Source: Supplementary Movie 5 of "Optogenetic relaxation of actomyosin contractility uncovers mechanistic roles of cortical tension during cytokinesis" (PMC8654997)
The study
The authors built OptoMYPT, a light-controlled tool meant to act on actomyosin contractility in chosen parts of a cell. Blue light makes SspB bind iLID, which is anchored in the plasma membrane (Stargazin-mEGFP-iLID, not displayed here). SspB is fused to mScarlet-I and to residues 1–169 of MYPT1, a fragment that binds the phosphatase PP1c, which acts on myosin light chains. They tested the tool in cultured cells and Xenopus embryos.

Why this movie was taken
It tests local illumination in an NIH-3T3 mouse fibroblast, a second cell type after MDCK cells. Left panel: SspB-mScarlet-I-MYPT169, showing where the tool is. Right panel: the same cell with Lifeact-miRFP703, marking F-actin, including stress fibers. Blue rectangles, when displayed, mark illuminated areas. The printed clock runs from 00:00 to 00:50 over 51 frames, probably hours:minutes, so about 1 min per frame; the unit is not stated. Scale bar 20 µm.

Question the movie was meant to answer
Does local blue light change the cell edge or the actin structures, and does any effect depend on which part of the cell is illuminated?

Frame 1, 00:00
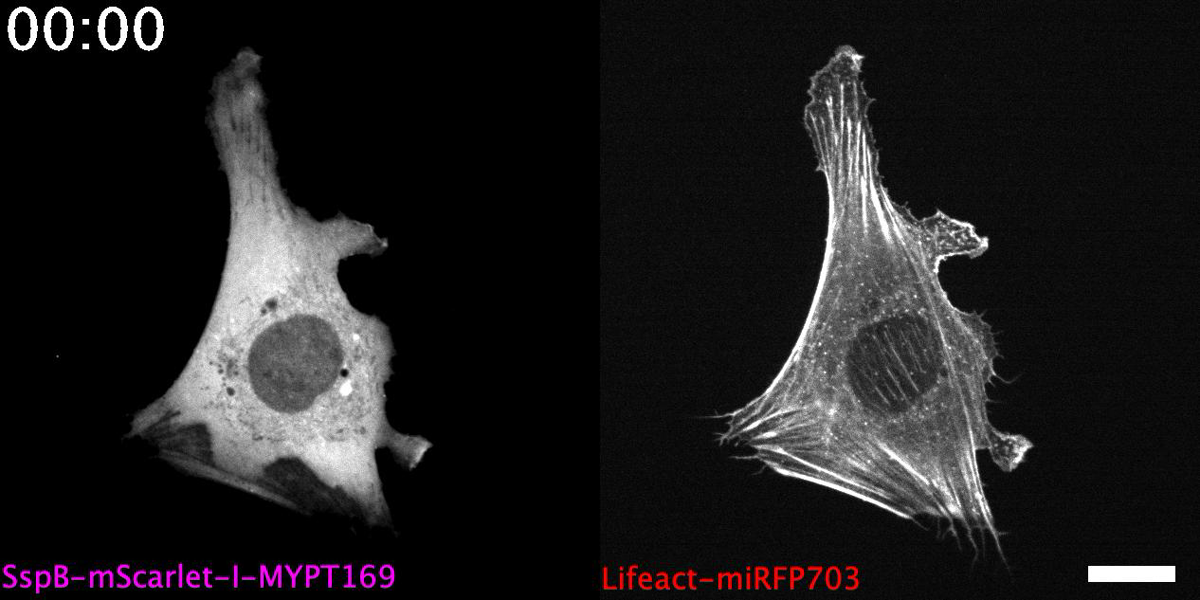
This fibroblast holds its shape by balancing pull against grip: myosin II contracts actin stress fibers, which are generally anchored to the substrate at focal adhesions, while actin polymerization pushes the edge outward. Myosin pulls when its light chains are phosphorylated, and PP1c reverses that. MYPT169 binds PP1c, so bringing it to the membrane with blue light should dephosphorylate myosin nearby and lower tension locally. The test is whether the edge and stress fibers then respond, and whether the response differs between parts of the cell.

No illuminated area is marked yet, so this is the baseline. The tool is spread through the cytoplasm, dimmer in the nucleus and excluded from vesicle-like spots, with no obvious enrichment along the edge, as expected for unrecruited SspB. It is also dim in patches behind the lower edge, probably where the cell is very thin, since Lifeact shows actin cables spanning there. The cell looks contractile: parallel stress fibers fill the long arm, fibers cross the nuclear region, and thick bundles line the inward-curved side and lower edge, a shape typical of edges under tension between adhesions. Thin spikes at the lower corners are probably retraction fibers or filopodia. Two small actin-rich protrusions on the opposite side may be sites of active spreading.

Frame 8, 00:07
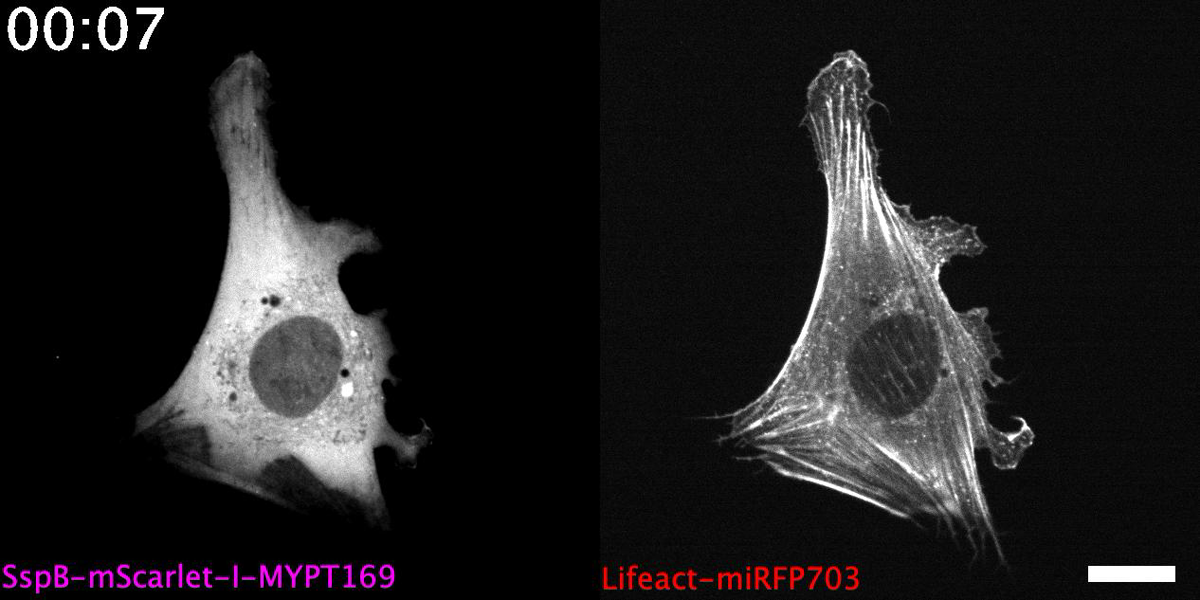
The fibroblast is still in its unstimulated state, with no illuminated area marked, and it shows how much its edge moves on its own. Actin turns over quickly in the small protrusions while the contractile framework holds. In the upper protrusion, Lifeact gathers into a bright tip by 00:02 and spreads out again by 00:04. The lower one builds a dense, folded tip from about 00:04 to 00:06, which has opened into a curled rim by 00:07. This looks like ruffling, probably branched actin assembly lifting a poorly attached edge. The tool also brightens in these tips, but thicker folded cytoplasm explains that without recruitment. The lower protrusion swells only briefly and the upper one loses about a tenth of its area, so ruffling fits better than the active spreading I suggested earlier.

The tip of the long arm ruffles too: a bright actin cap at 00:02 moves to one side by 00:04 and has flattened by 00:07. The flank beside the nucleus becomes more scalloped. The stress fibers of the arm, the inward-curved side and the lower bundles barely change, so tension and adhesion there are probably balanced. A light response must therefore exceed this local ruffling, or alter the stable edges.

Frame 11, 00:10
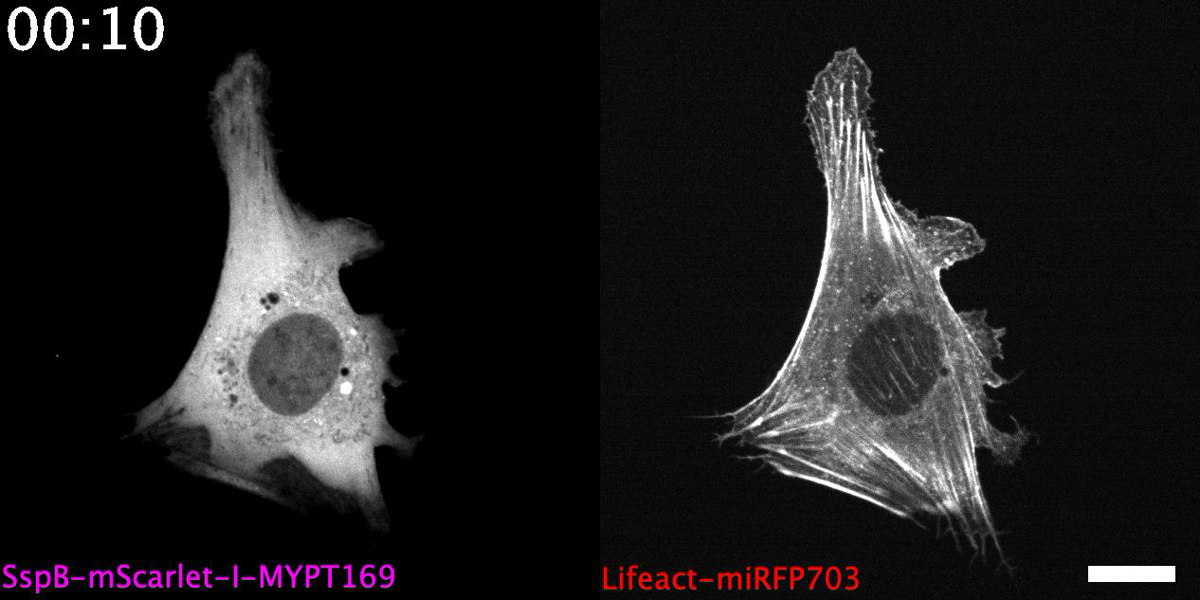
The fibroblast is still unstimulated, with no illuminated area marked, and its lower protrusion now shows how a ruffle ends. The curled, actin-dense rim shrinks by 00:08, leaves a thin bright spike at 00:09, and by 00:10 the lobe is a small, dim, pointed remnant trailing fine threads. Branched actin there has probably been disassembled while the poorly attached membrane drew back, the threads being retraction fibers held at the last contact points.

The upper protrusion instead persists: its tip narrows at 00:09, then is rounded at 00:10 with Lifeact along its outer rim, consistent with renewed polymerization. Another fold appears on the opposite side of the long arm's tip at 00:08, condenses at 00:09 and is nearly gone by 00:10.

The scalloped flank beside the nucleus is slowly gaining ground, roughly 3 µm² per minute since 00:01, and one of its spikes has an actin-rich fold at its root by 00:10. This flank is therefore already mildly protrusive before any light. The stress fibers and inward-curved edge hold throughout, and the tool remains cytoplasmic. The cell's own edge can retract, ruffle or creep within minutes without light or any visible loss of the contractile framework.

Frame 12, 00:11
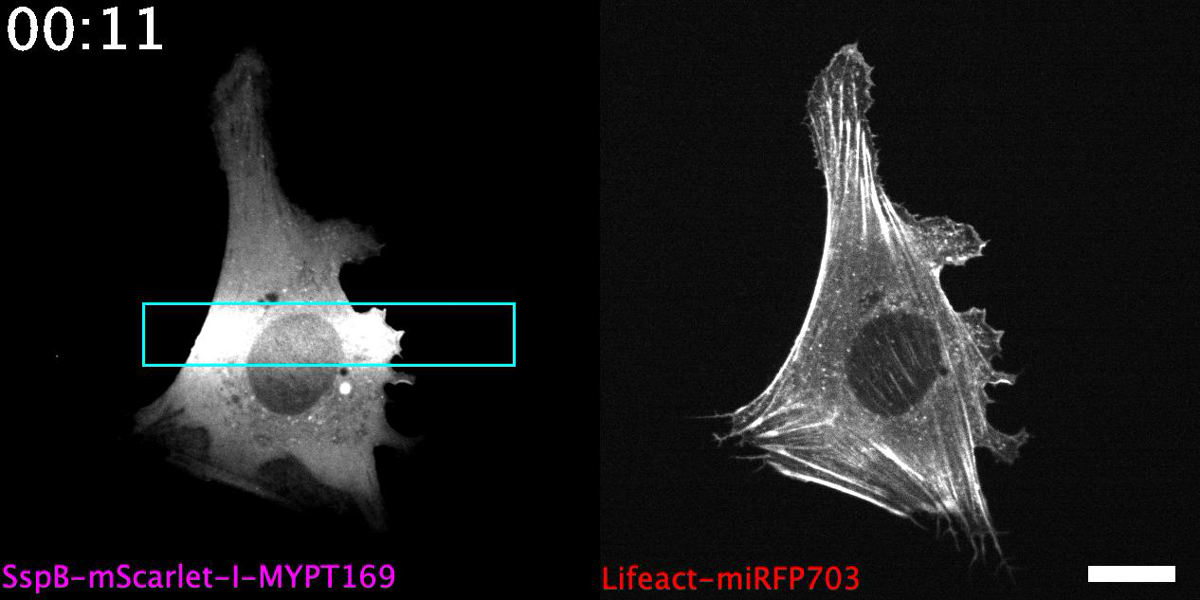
Blue light now recruits the tool to the membrane in a band across the cell's middle, covering part of the nucleus, the tense inward-curved edge and the scalloped flank. Within one frame, SspB-mScarlet-I-MYPT169 rises to the top of the display range there, while the arm and lower cell lose about a third to two fifths of their signal. This fits diffusion and capture: soluble SspB reaches the band, binds activated iLID and leaves less tool elsewhere. The opposite changes argue against simple brightening by the light. Signal also rises over the lit half of the nucleus, probably from membrane above and below it, and spills slightly past the box, perhaps through scattered light or lateral diffusion of activated iLID.

The main actin framework has not visibly responded: Lifeact still shows fibers across the nucleus and the inward-curved bundle. One small edge change is present. The spike that had an actin fold at its root at 00:10 has become a short, actin-rimmed projection about 2 µm further out, just beyond the band's lower border. Because it was forming before the light, it cannot be assigned to recruitment. PP1c-driven myosin dephosphorylation may have begun, but this movie cannot show it directly.

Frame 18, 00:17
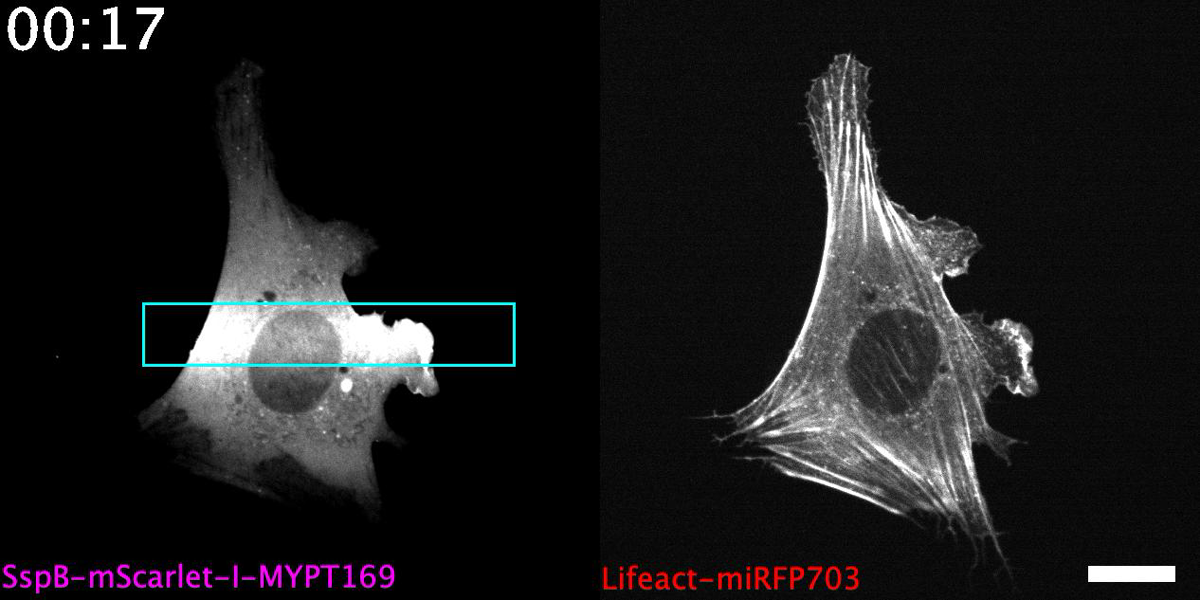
The lit flank is now pushing out a broad lobe, the first edge change that clearly exceeds the baseline ruffling. It grows from the small projection that was already forming just outside the band's lower border, where the tool was at first only slightly raised. The projection enlarges at 00:12–00:13, reaches into the band by 00:13–00:14, joins the scalloped lit edge around 00:14–00:15, and becomes a rounded front by 00:17, about 8 µm beyond the earlier edge. The flank now gains nearly 20 µm² per minute, several times its pace before light. Lifeact concentrates at the tip from 00:15, consistent with branched actin assembly and ruffling; folded membrane there would also brighten the recruited tool.

Lower myosin activity probably weakens inward pull and retrograde actin flow, so polymerization gains ground. Chance ruffling remains possible, since this flank was already active, but the unlit upper protrusion does not advance and its tip curls back by 00:17, while the unlit lower remnant shrinks.

The equally lit inward-curved edge does not move measurably, and fibers over the nucleus persist. Recruitment alone therefore does not make an edge advance. The flank was probably primed with protrusive actin, while the thick bundle may still restrain the opposite side, perhaps because myosin inside it is out of reach of a phosphatase held at the membrane. The long arm's tip draws back slightly.

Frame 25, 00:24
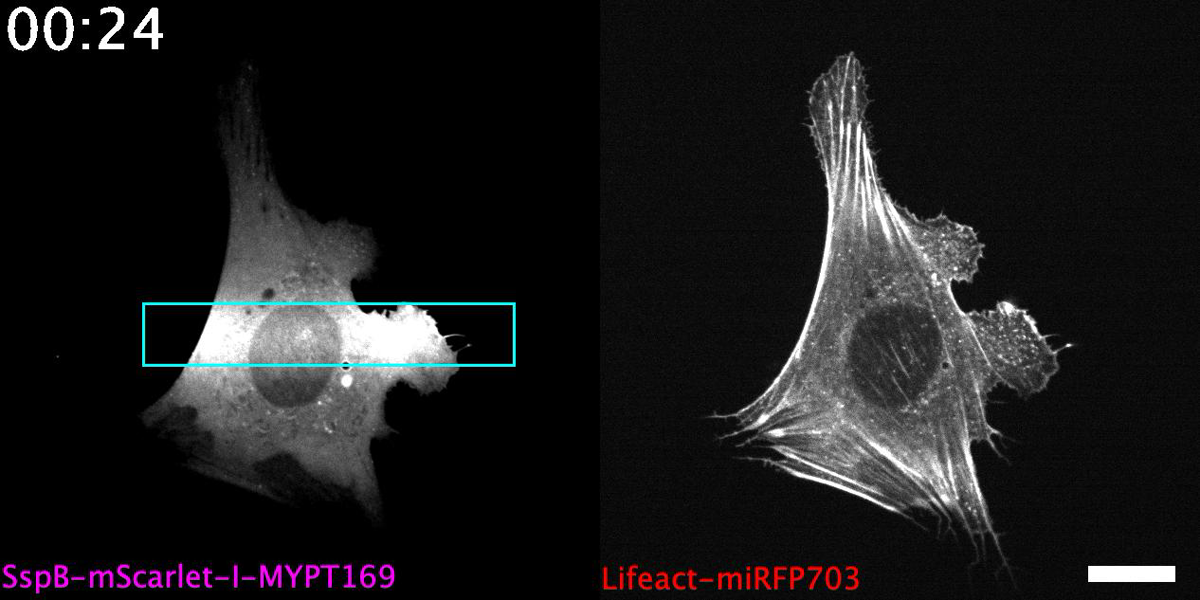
The lit flank keeps advancing, then consolidates. Its lobe reaches about 15 µm beyond the pre-light edge by 00:20–00:22, then slips back 2–3 µm and holds through 00:24. Lifeact first marks a dense front at 00:18, which breaks up over 00:19–00:20 into patches behind a broader edge. By 00:24 the lobe has a dimmer, speckled interior with thin spikes at its rim, suggesting that much of the ruffle has flattened into a spread lamella. Ruffling continues at its upper corner from about 00:21 to 00:23. The spikes may be filopodia, or retraction fibers left where the edge slipped back.

The mostly unlit upper protrusion also spreads now: it gains about a third in area between 00:17 and 00:24, mainly along the side facing the band. Tool spillover or relaxed tension in the adjoining lit cortex could favor this, but so could spontaneous growth. The unlit lower remnant instead shrinks to fine spikes. With these losses elsewhere, the whole cell's projected area rises by only about 3% at most, so the lobe comes largely from redistributing cell area. Lowered contractility probably lets protrusion persist here, while membrane tension or limited adhesion may cap its advance.

The lit inward-curved edge stays put with its actin bundle intact, so contractility there is either insufficiently reduced or not what limits protrusion.

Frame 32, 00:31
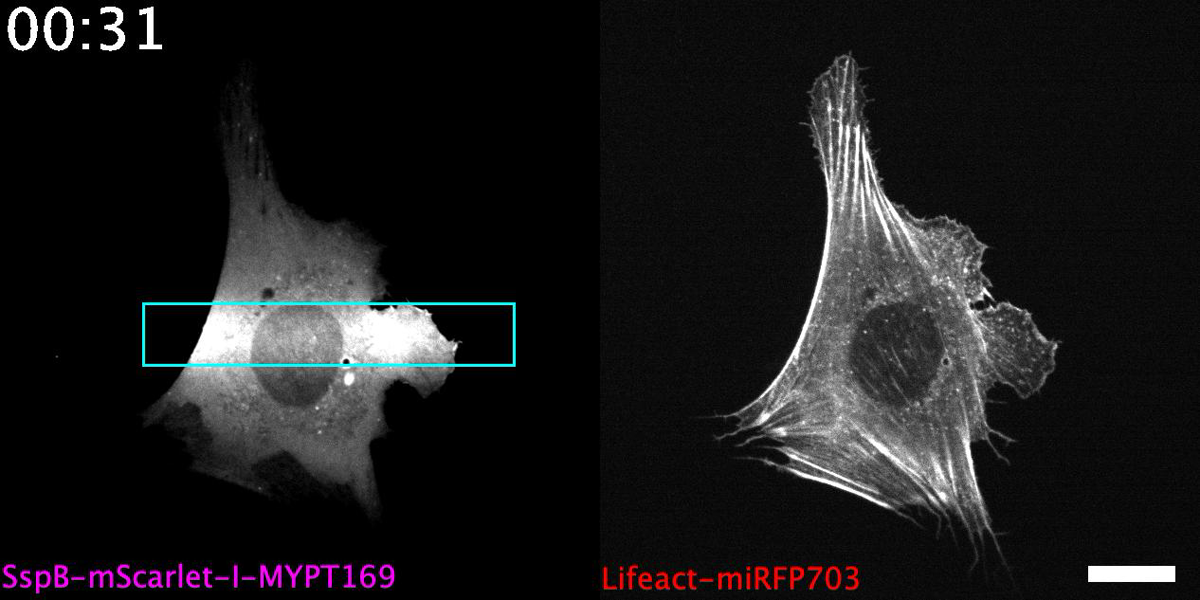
The lit lobe has stopped gaining ground but keeps its spread area, while the upper protrusion continues to spread toward it and nearly closes the gap between them. The lobe's front flares with Lifeact at 00:26, then thins to a fine rim without net advance, so continuing polymerization is probably offset by retrograde flow or membrane tension. Actin lines run outward from its base into its interior from about 00:25 and become better aligned by 00:28, perhaps thin bundles that help to stabilize it.

The upper protrusion builds a dense ruffle on its side facing the lit band from 00:26 to 00:28. This folds back over 00:29–00:30 and flattens by 00:31, leaving that side about 4 µm closer to the band than at 00:24. This mostly unlit protrusion has now gained about 70% in area since 00:17, so protrusion is not confined to the lit edge. Tool spillover or relaxed tension in the adjoining lit cortex remains possible, but spontaneous ruffling is equally plausible.

The inward-curved bundle still holds, and fibers over the nucleus keep their contrast. The thin, long fibers beside the nucleus, which cross the band toward the lobe's base, begin to fade there by 00:30.

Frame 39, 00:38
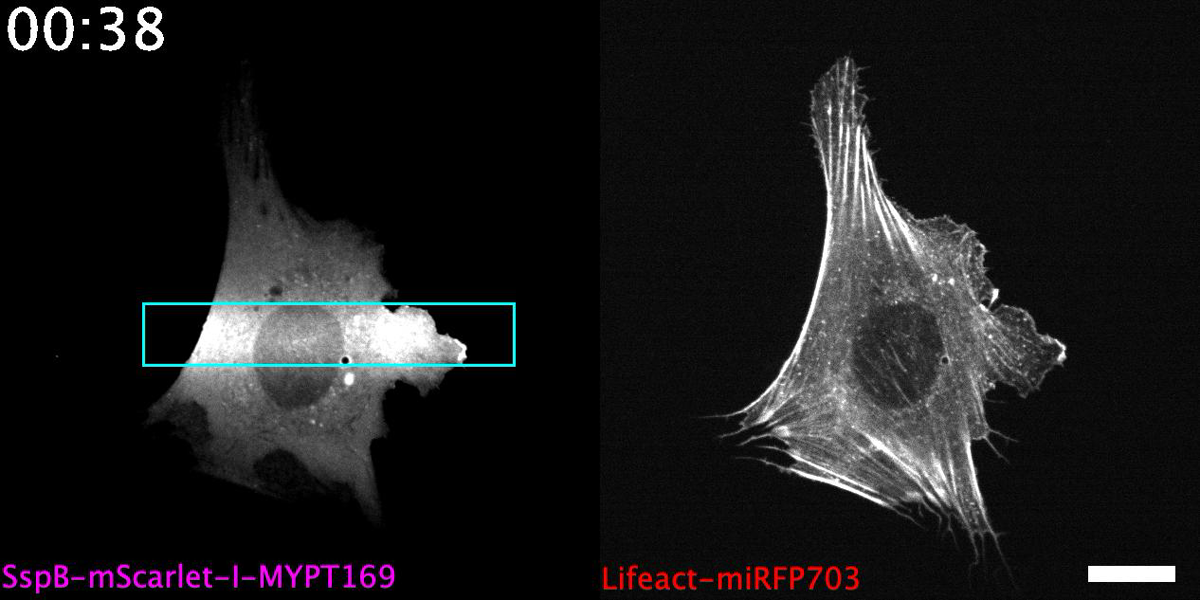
The lit lobe is now being maintained rather than enlarged, with actin assembly at its front largely spent on ruffling. Its outer corner sharpens into a small spike by 00:34, curls by 00:36 and condenses into an actin-dense tip at 00:38, gaining only about 1.5 µm. The tool brightens in the same tip, as expected where recruited membrane folds. Recruitment therefore persists without renewed fast spreading, so low contractility is probably no longer the limiting factor; adhesion, membrane tension or actin supply could be.

Fine actin lines from the lobe's base into its interior persist and are easy to follow at 00:36–00:38. They may be bundles anchoring it to new adhesions, but adhesions are not labelled. The thin, long fibers beside the nucleus are clearly fainter within the band, while their lengths toward the arm and the lower corner keep their contrast. Local relaxation could cause this, as could regrouping of their actin into the lobe's lines.

The upper protrusion also ruffles toward the lobe, but its fold compacts by 00:37 and shrinks at 00:38, so the gap closure I described has stalled. Fibers over the nucleus remain distinct, and the lit inward-curved bundle still holds.

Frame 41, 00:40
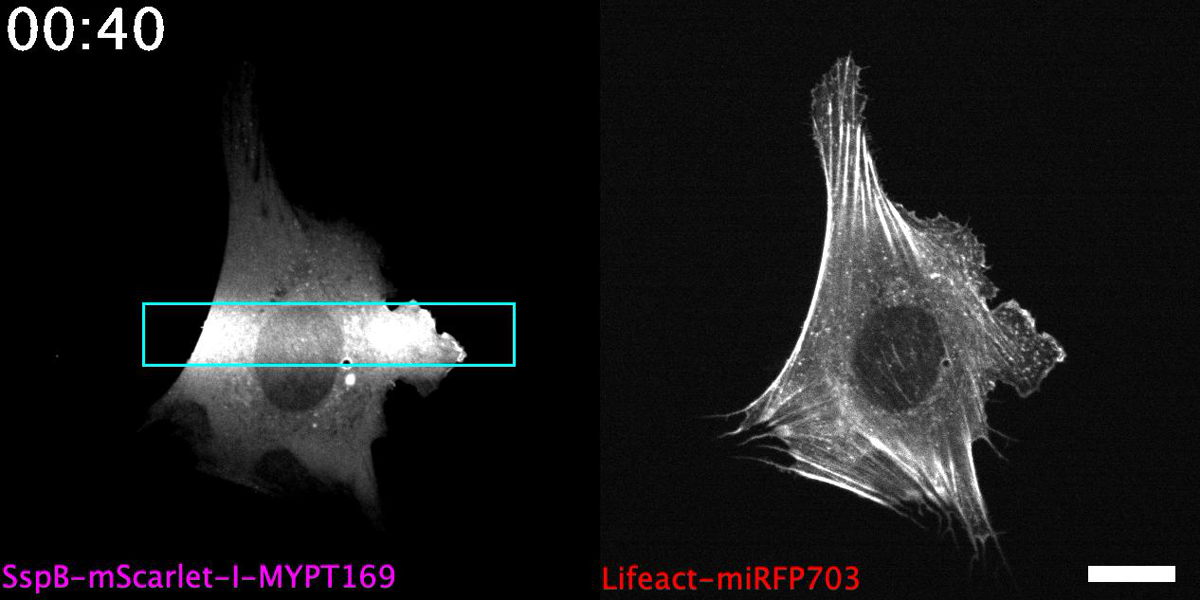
The lit lobe is breaking its front into separate ruffling zones while keeping its reach. The actin-dense tip of 00:38 opens into a looped rim at 00:39 and is a ragged fold by 00:40, without net advance. Just behind it the edge draws in, leaving a notch between this outer corner and the upper corner, which swells slightly past the band's border by 00:40. Behind this restless rim, the aligned actin lines from the lobe's base remain clear among scattered patches, so the ruffling is confined to the front while the interior stays organized.

Polymerization probably continues in patches, with membrane lifting and folding back where adhesion is weak. Because the tool remains concentrated across the lobe, these local retreats are unlikely to mean lost recruitment.

The compact fold on the upper protrusion thins to a small loop at 00:39 and is gone by 00:40, ending that attempt to close the gap. At the unlit lower corner of the cell, membrane begins to fill in between two retraction fibers. The inward-curved bundle still holds; fibers over the nucleus remain, with somewhat less contrast.

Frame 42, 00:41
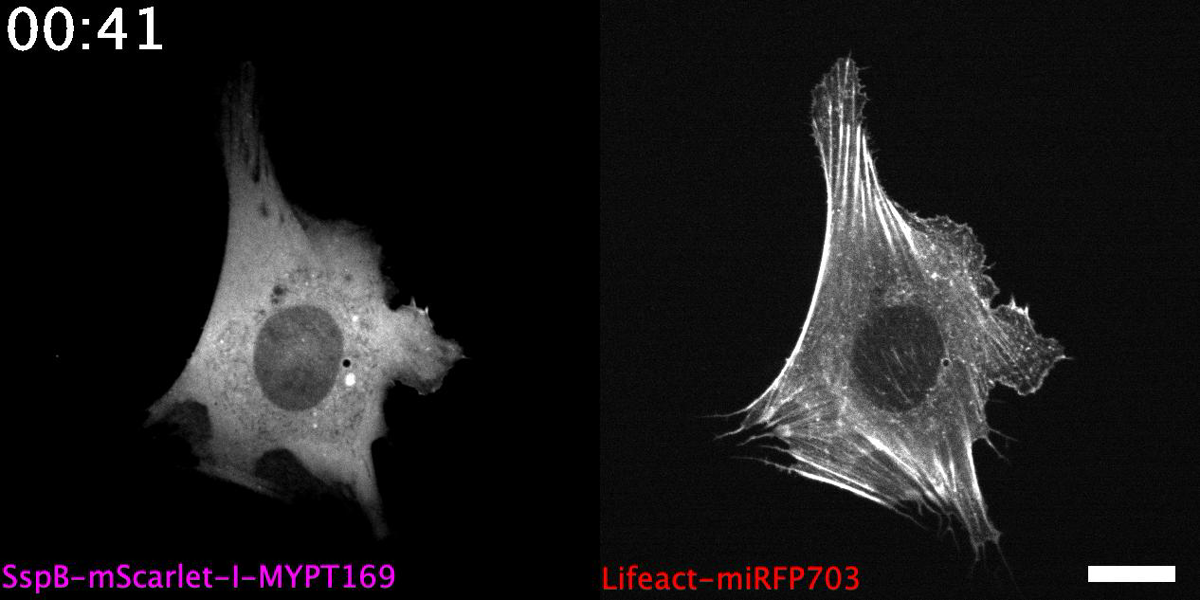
The cell is releasing the tool from its membrane now that the illumination mark is gone. Within one frame, SspB-mScarlet-I-MYPT169 loses most of its band, including the part over the nucleus, while the arm and lower cell brighten. Release is not quite complete: the band is still about a third brighter than the cytoplasm above it, and the arm remains depleted. This mirrors the depletion seen at recruitment: iLID probably relaxes to its dark form and lets go of SspB, which diffuses away. In HeLa cells, iLID released SspB with a half-time of about 20 s (PMC10393062), which fits a clock in minutes.

The lobe has not yet collapsed, so its shape does not depend instant by instant on bound tool. Its ragged outer fold thins to a pointed tip, and its upper corner now carries short actin-rich spikes and sits slightly back. That could be early withdrawal leaving retraction fibers, but one frame cannot separate it from ongoing ruffling. Kinases must presumably rephosphorylate myosin before tension returns, so any recoil should lag. Far from the former band, the lower corner extends a web of membrane about 2 µm along its retraction fibers, a spread that had begun before release. The inward-curved bundle is unchanged and fibers over the nucleus are still visible.

